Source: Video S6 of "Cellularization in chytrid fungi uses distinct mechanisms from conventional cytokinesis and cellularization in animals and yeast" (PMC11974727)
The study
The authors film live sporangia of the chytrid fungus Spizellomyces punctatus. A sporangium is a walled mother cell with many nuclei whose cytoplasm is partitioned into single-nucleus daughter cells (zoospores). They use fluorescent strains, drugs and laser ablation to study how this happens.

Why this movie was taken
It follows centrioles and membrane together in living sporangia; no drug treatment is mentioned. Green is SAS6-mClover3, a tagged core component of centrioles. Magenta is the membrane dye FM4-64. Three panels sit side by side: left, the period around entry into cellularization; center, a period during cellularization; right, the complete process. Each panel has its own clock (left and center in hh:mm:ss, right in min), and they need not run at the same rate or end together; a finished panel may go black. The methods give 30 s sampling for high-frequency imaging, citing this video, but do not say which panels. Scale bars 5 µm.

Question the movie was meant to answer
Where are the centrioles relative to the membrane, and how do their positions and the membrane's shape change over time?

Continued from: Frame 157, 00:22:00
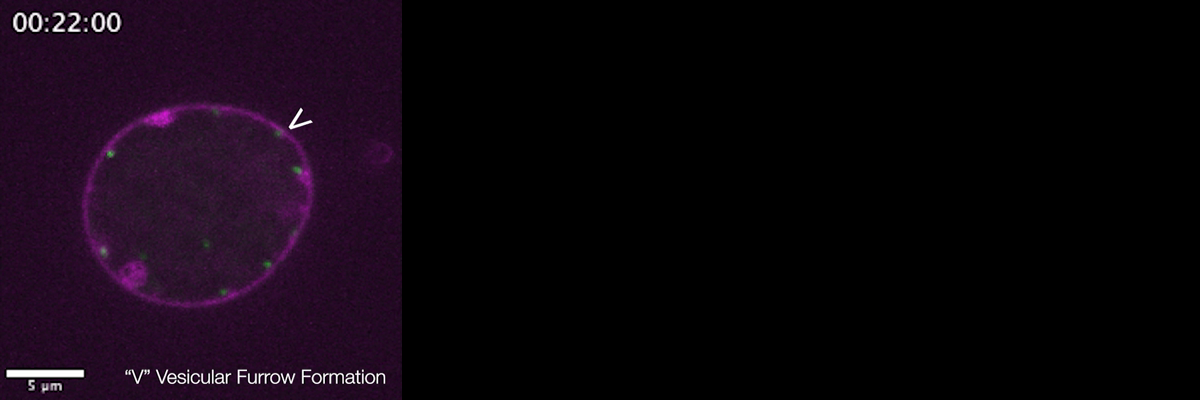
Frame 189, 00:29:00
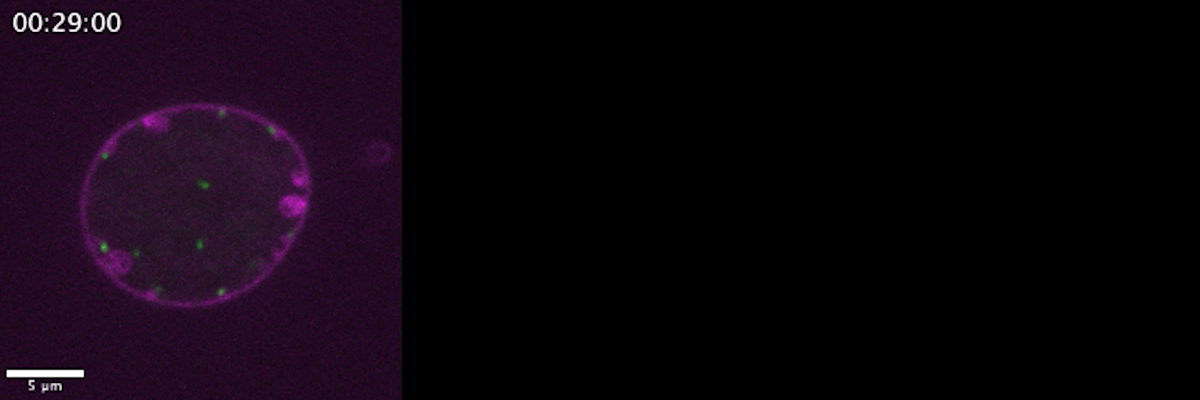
The entry-stage sporangium is starting furrows at more of its docked centrioles, while others remain deep. The site marked at 22:00, then a centriole with little FM4-64, carries a small membrane patch by 27:30 that persists at 29:00, again supporting docking before membrane build-up. By 29:00 FM4-64 also thickens beside a long-docked centriole on the opposite side, and new patches appear along the lower surface, one next to a centriole.

On the right-hand side, a diffuse patch becomes a bright, hollow pocket by 27:00–27:30, probably through membrane accumulation, though it may partly have moved into focus. The upper pocket is hollow at 23:30, nearly absent at 26:00 and back by 27:00, so pockets remain changeable in this plane.

Three centrioles now lie away from the surface. One keeps its place on the cytoplasmic side of the lower-left pocket, one stays deeper below the lower surface, and a third comes into view near the centre, faint at 23:00 and sharp from 26:00. They brighten and fade repeatedly, as expected if they drift in depth without being anchored to the surface membrane. One looks elongated at 27:30, which fits a closely spaced pair. No sheet crosses the cytoplasm yet.

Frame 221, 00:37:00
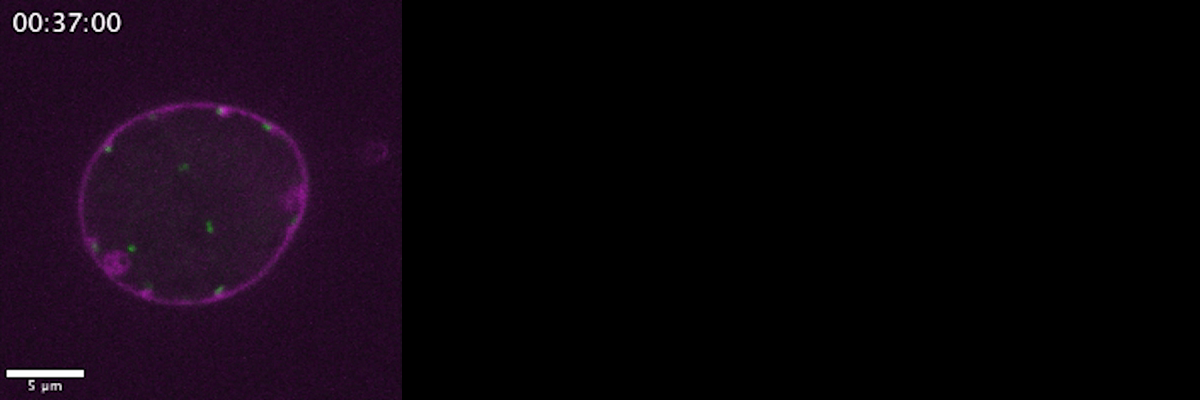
The entry-stage sporangium is still adding membrane at docked centrioles, but individual pockets wax and wane instead of growing steadily inward. The centriole at the top surface, which had only a brief membrane patch at about 25:00, gains a compact one by 32:30 that persists to 37:00, another case of docking first. The upper-left pocket shrinks, briefly returns beside a centriole at 33:00, then almost disappears while that centriole stays faintly visible. The right-hand pockets fade into one diffuse patch by 37:00, through membrane redistribution or tilting out of plane. The lower-left pocket remains round and is clearly hollow at 37:00, with centrioles on both its surface and cytoplasmic sides. The inner one came from deeper in the cytoplasm, so one furrow may serve more than one nucleus.

Docked centrioles barely move, whereas the two deep ones shift and brighten or fade at different times, so whole-field focus drift alone cannot explain them. They are probably unanchored, and the lower one's two lobes by 37:00 suggest a pair. No sheet crosses the cytoplasm.

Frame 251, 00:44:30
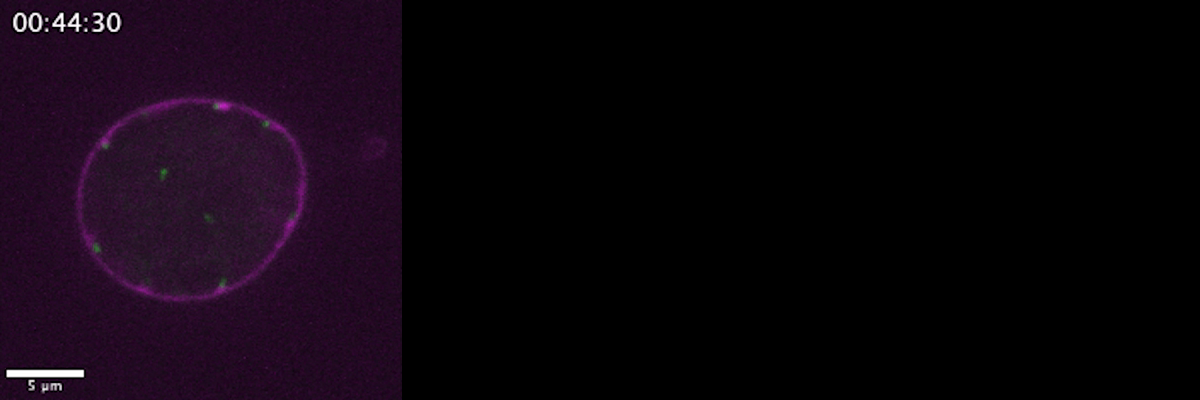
The entry-stage sporangium keeps its centrioles docked while its large furrow pockets disappear from this section, so docking is the more stable feature here. The lower-left pocket loses its sharp, hollow form by 39:30 and is gone by 40:30, along with the centriole on its cytoplasmic side, while the centriole at the adjoining surface stays. That inner centriole shifts towards the surface as the pocket blurs, and both fade within about a minute, so they may have left the focal plane together; nothing here shows the pocket collapsing. The right-hand pocket becomes compact beside a centriole at 40:30, then shrinks away by 44:30, through membrane redistribution or a change in depth. The small patch beside the top centriole persists throughout.

The two deep centriole signals remain away from the surface. Each appears elongated or two-lobed and changes orientation, as expected of pairs turning freely with their nuclei or in the cytoplasm. No sheet crosses the cytoplasm.

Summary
The sporangium divides a shared, multinucleate cytoplasm by growing membrane inward between nuclei, with centrioles close to the membrane from early on. In the entry-stage sporangium, the authors follow three centrioles from arrival at the plasma membrane (6:30, 7:00, 10:00) to vesicular furrow formation at the same sites (14:30, 22:00, 19:00). Larger FM4-64 pockets, some hollow, come and go at other surface sites until about 44:00, while most docked centrioles stay put.

In the partitioning sporangium (0–30:00), sheets grow, join, detach and straighten, often with centrioles alongside.

In the complete sequence, the membrane stays smooth until 33 min. Surface pockets appear at 36 min and multiply until 60 min, sheets cross the cytoplasm by 72 min, and polygons form by 84–87 min. A near-continuous network at 117 min keeps rearranging, then cells round up and shift position from about 207 to 231 min, probably as zoospores mature; in a companion recording, walls blur in the same way as long tubulin bundles, probably flagella, appear. Nuclei and cytoskeleton are unlabelled here, but in a companion recording most finished compartments hold a single nucleus. Release is not shown.

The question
The movie answers this partly. Centrioles go from dispersed (entry-stage and complete sequences at 0) to mainly peripheral (entry-stage 16:00–44:30; complete sequence 48 min). At the three followed sites docking leads the marked furrow by about 8, 15 and 9 min. The order is not universal: the first large pocket begins as a patch growing by 3:00–4:30, when its nearest centriole is still about 1 µm from the membrane. Membrane changes from a smooth outline to pockets, wandering sheets (central panel, 19:30–29:00) and polygons (complete sequence, 117–174 min). Centrioles often remain beside sheets, walls and junctions, but some junctions have none visible. Three-dimensional contact is unresolved, and nothing here tests whether centrioles cause furrowing.

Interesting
1. Docked centrioles outlast their pockets: large entry-stage pockets repeatedly fade and return at the same sites, and are gone by 44:30 while centrioles remain. Pockets could be recyclable membrane reserves. Confidence is moderate, because pockets may leave the focal plane. Fast volumetric imaging with a membrane-impermeant dye outside the cell would test persistence and whether lumens open outward.

2. A deep centriole approaches a furrow pocket: it goes from about 5 µm to 2.5 µm below the surface between 13:00 and 20:30, then stays beside the lower-left pocket until about 40:00. Other centrioles stay deep, often elongated and turning. Nuclei may be drawn to membrane that has already folded in, so that one furrow serves several. The path is fairly sure, its cause speculative. Tracking centrioles and nuclei in 3D, with and without microtubules, would test it.

3. Wavy sheets become straight, meeting at a peak beside centrioles at 29:30 in the partitioning sporangium, and polygons form in the complete sequence. This suggests tension, perhaps with centriole-linked anchors. In a companion recording, a laser-cut early actin furrow recoils and regrows within about a minute, so tension is plausible in later sheets too; confidence in anchoring is low. Cutting these later sheets, with and without actomyosin inhibition, would test tension; ablating the adjacent centriole would test anchoring.

